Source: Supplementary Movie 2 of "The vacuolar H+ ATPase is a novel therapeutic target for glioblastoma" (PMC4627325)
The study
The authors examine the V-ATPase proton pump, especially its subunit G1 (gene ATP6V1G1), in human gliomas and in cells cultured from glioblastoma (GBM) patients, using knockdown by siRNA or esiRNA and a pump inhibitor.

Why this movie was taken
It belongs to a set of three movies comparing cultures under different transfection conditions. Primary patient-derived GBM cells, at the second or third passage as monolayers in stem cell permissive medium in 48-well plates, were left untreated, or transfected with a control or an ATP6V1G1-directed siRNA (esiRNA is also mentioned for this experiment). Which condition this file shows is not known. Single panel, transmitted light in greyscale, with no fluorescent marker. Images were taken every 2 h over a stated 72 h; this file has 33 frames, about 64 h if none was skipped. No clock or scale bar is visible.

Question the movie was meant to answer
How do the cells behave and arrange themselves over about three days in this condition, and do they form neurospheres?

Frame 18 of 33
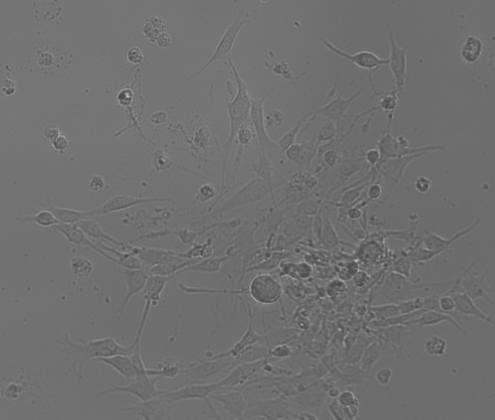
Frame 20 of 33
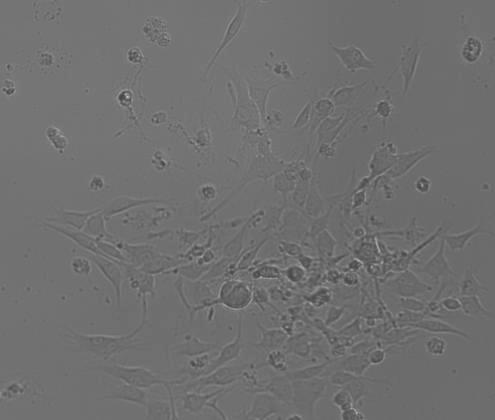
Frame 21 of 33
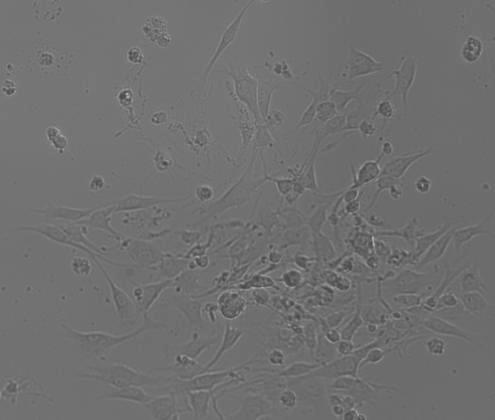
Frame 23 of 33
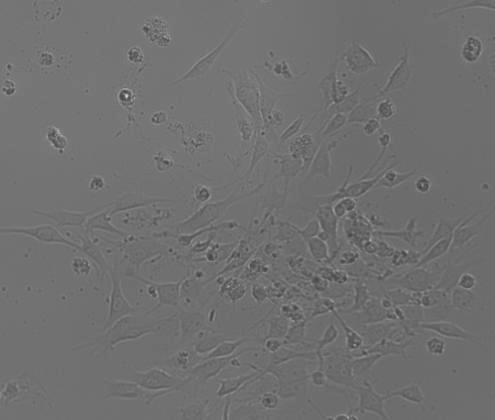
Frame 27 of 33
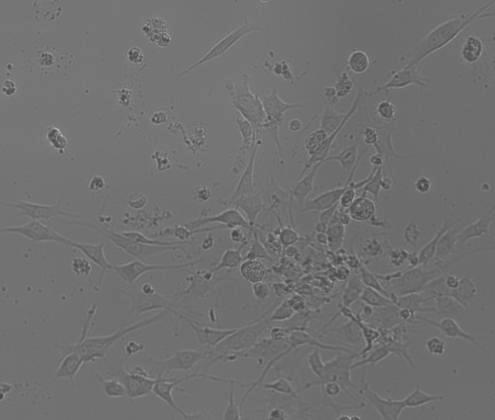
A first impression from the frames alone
Two broken-up spheres regain smooth rims in the same 2 h interval as a separate fringe cell rounds up. Frames: the second sphere turns into a granular heap at frames 21-22 and the first is already ragged. At frame 25 both have crisp rims around granular interiors, and an upper-fringe cell has rounded up again. Known: apoptotic bodies normally disperse or swell and are not expected to rebuild a smooth sphere; blebbing can be reversible, and recovery from late blebbing has been reported. Inference: the bodies either recovered cortical tension, fused their blebs, or swelled passively as they died. The timing at three separate places hints at a well-wide trigger such as a change in medium, osmolarity or temperature, but could be coincidence.

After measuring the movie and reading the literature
Two broken-up tumour cells become round again
In one movie, two large tumour cells that had turned into grainy heaps became round with a clear edge again for roughly 12 hours and then turned ragged or faint without spreading, which looks more like a late stage of dying than recovery, although no test of death was made and the shared timing needs no common cause.

What cannot be settled comes first: no marker of death, z-stack or feeding record exists, and frames are 2 h apart, so cause and mechanism are untested.

The first reader saw two large round cells break into grainy heaps and regain smooth rims at frame 25, as a third cell rounded up. I followed four grainy bodies. A rim returned in two; the two in the upper fringe stayed grainy to frame 33. Of the two, one is clearly the same object throughout. This second body is smooth at frame 20, crenated at 21, grainy at 22-24 and rimmed at 25. Its edge contrast goes from 31.5 to 18.2 at frame 23 and back to 29.3 at 25, although it dips again to 22.0 at frame 27. Change begins by frame 24, so the return is not a single-interval event. The other body shows the same order, but it shifts 18 px while indistinct, and its contrast gain is small, so replacement remains possible. Drift and whole-frame focus are steady; a local change in height is not excluded.

Do the bodies recover? Neither spread again in 16 h. The second faded by frames 32-33, and the first turned ragged by eye, though its measured contrast did not fall. Coarse granules persisted in the first. Dying cells in culture are known to pass from blebbing to a rounded, ballooned stage and then lyse, and I prefer that reading at about even odds. Size gives mixed evidence: the second body shrank from 616 to 318 px, then regained only to 397. That could be limited swelling or blebs rejoining; it corrects my earlier statement that there was no swelling. Rejoining of apoptotic fragments is published for other cancer cells, which then live or form spheres; these two did not.

The shared trigger is not supported. The third cell was already round at 22, spread at 23-24, round again from 25, and never grainy. New rings (4; range 0-5) and unusual tiles (6 of 180; range 2-18) do not peak at frame 25, although tiles are slightly above the preceding frames and the ring test is coarse. With two bodies, coincidence suffices.

By layout this is the control-siRNA movie (inference), so pump knockdown is not needed. The esiRNA movie has one uncertain similar case. The paper shows only start and end images, and Supplementary Figs 8 and 9 show fixed-time death assays.

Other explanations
(a) Local height or focus change as the bodies shift, about 0.2. For: both moved 15-40 px over frames 22-25, and the rim depends on height; the second body's rim dips at frame 27 and returns. Against: whole-frame focus steady; its edge broke in open space. Needs a z-stack.
(b) Recovery, bleb retraction or rejoining (anastasis, blebbishield), about 0.12. For: the second body is continuous and its area rises about 25% as the rim returns, as would happen if blebs rejoined. Against: 0 of 2 respread, later raggedness, a fragment left outside.
(c) Replacement by a neighbour, about 0.15, for the first body.
(d) Well-wide trigger, about 0.03. Against: no peak in rings or tiles, 2 of 4 granular bodies unaffected through frame 33. For: frame 25 is slightly above frames 19-24 in tile count, and a debris patch changed then.
(e) Mitosis for the fringe cell: possible, but no division seen through frame 33.

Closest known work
Nearest: PMC5216131 (opened at passages). Same: time-lapse of dying cells going from blebbing to a rounded, ballooned outline. Different: etoposide-treated macrophages, minutes, clear swelling, gasdermin (DFNA5) tested; here hours, only partial regain of area, no test.
PMC6170572 (opened at passages): anastasis review; HeLa and H446 fragments coalesce after the inducer is removed. Same: fragments regain one outline. Different: those cells recover a normal shape.
PMC4979437 and PMC4876976 (opened at passages): cancer stem cells rebuild blebbishields from apoptotic blebs, then form spheres. Same: smooth re-formed bodies, cancer stem setting. Different: marked, induced, bladder cancer line RT4P in the passages read; fusion and growth follow.
PMC12401683 (opened): apoptotic bodies last about 3-6 h, then lyse.
Left as new: only a glioblastoma example with a long (about 12 h) rimmed phase; not found in searches 16-18, 20, 29, 31, 36, which match titles and abstracts only.

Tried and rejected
Whole-frame focus change or drift: rejected from frame 3. Field-wide trigger: not supported. Earlier claim of no swelling: withdrawn after the contour fit. Earlier claim that both rims fade by measurement: kept for the second body, by eye only for the first. Failed tools: first ring detector gave no output; ray-cast area leaked into neighbours. Contour areas of the first body while granular (375-745 px) are unreliable. Edge fraction does not discriminate: the granular fringe body near x=340 reaches 0.96.

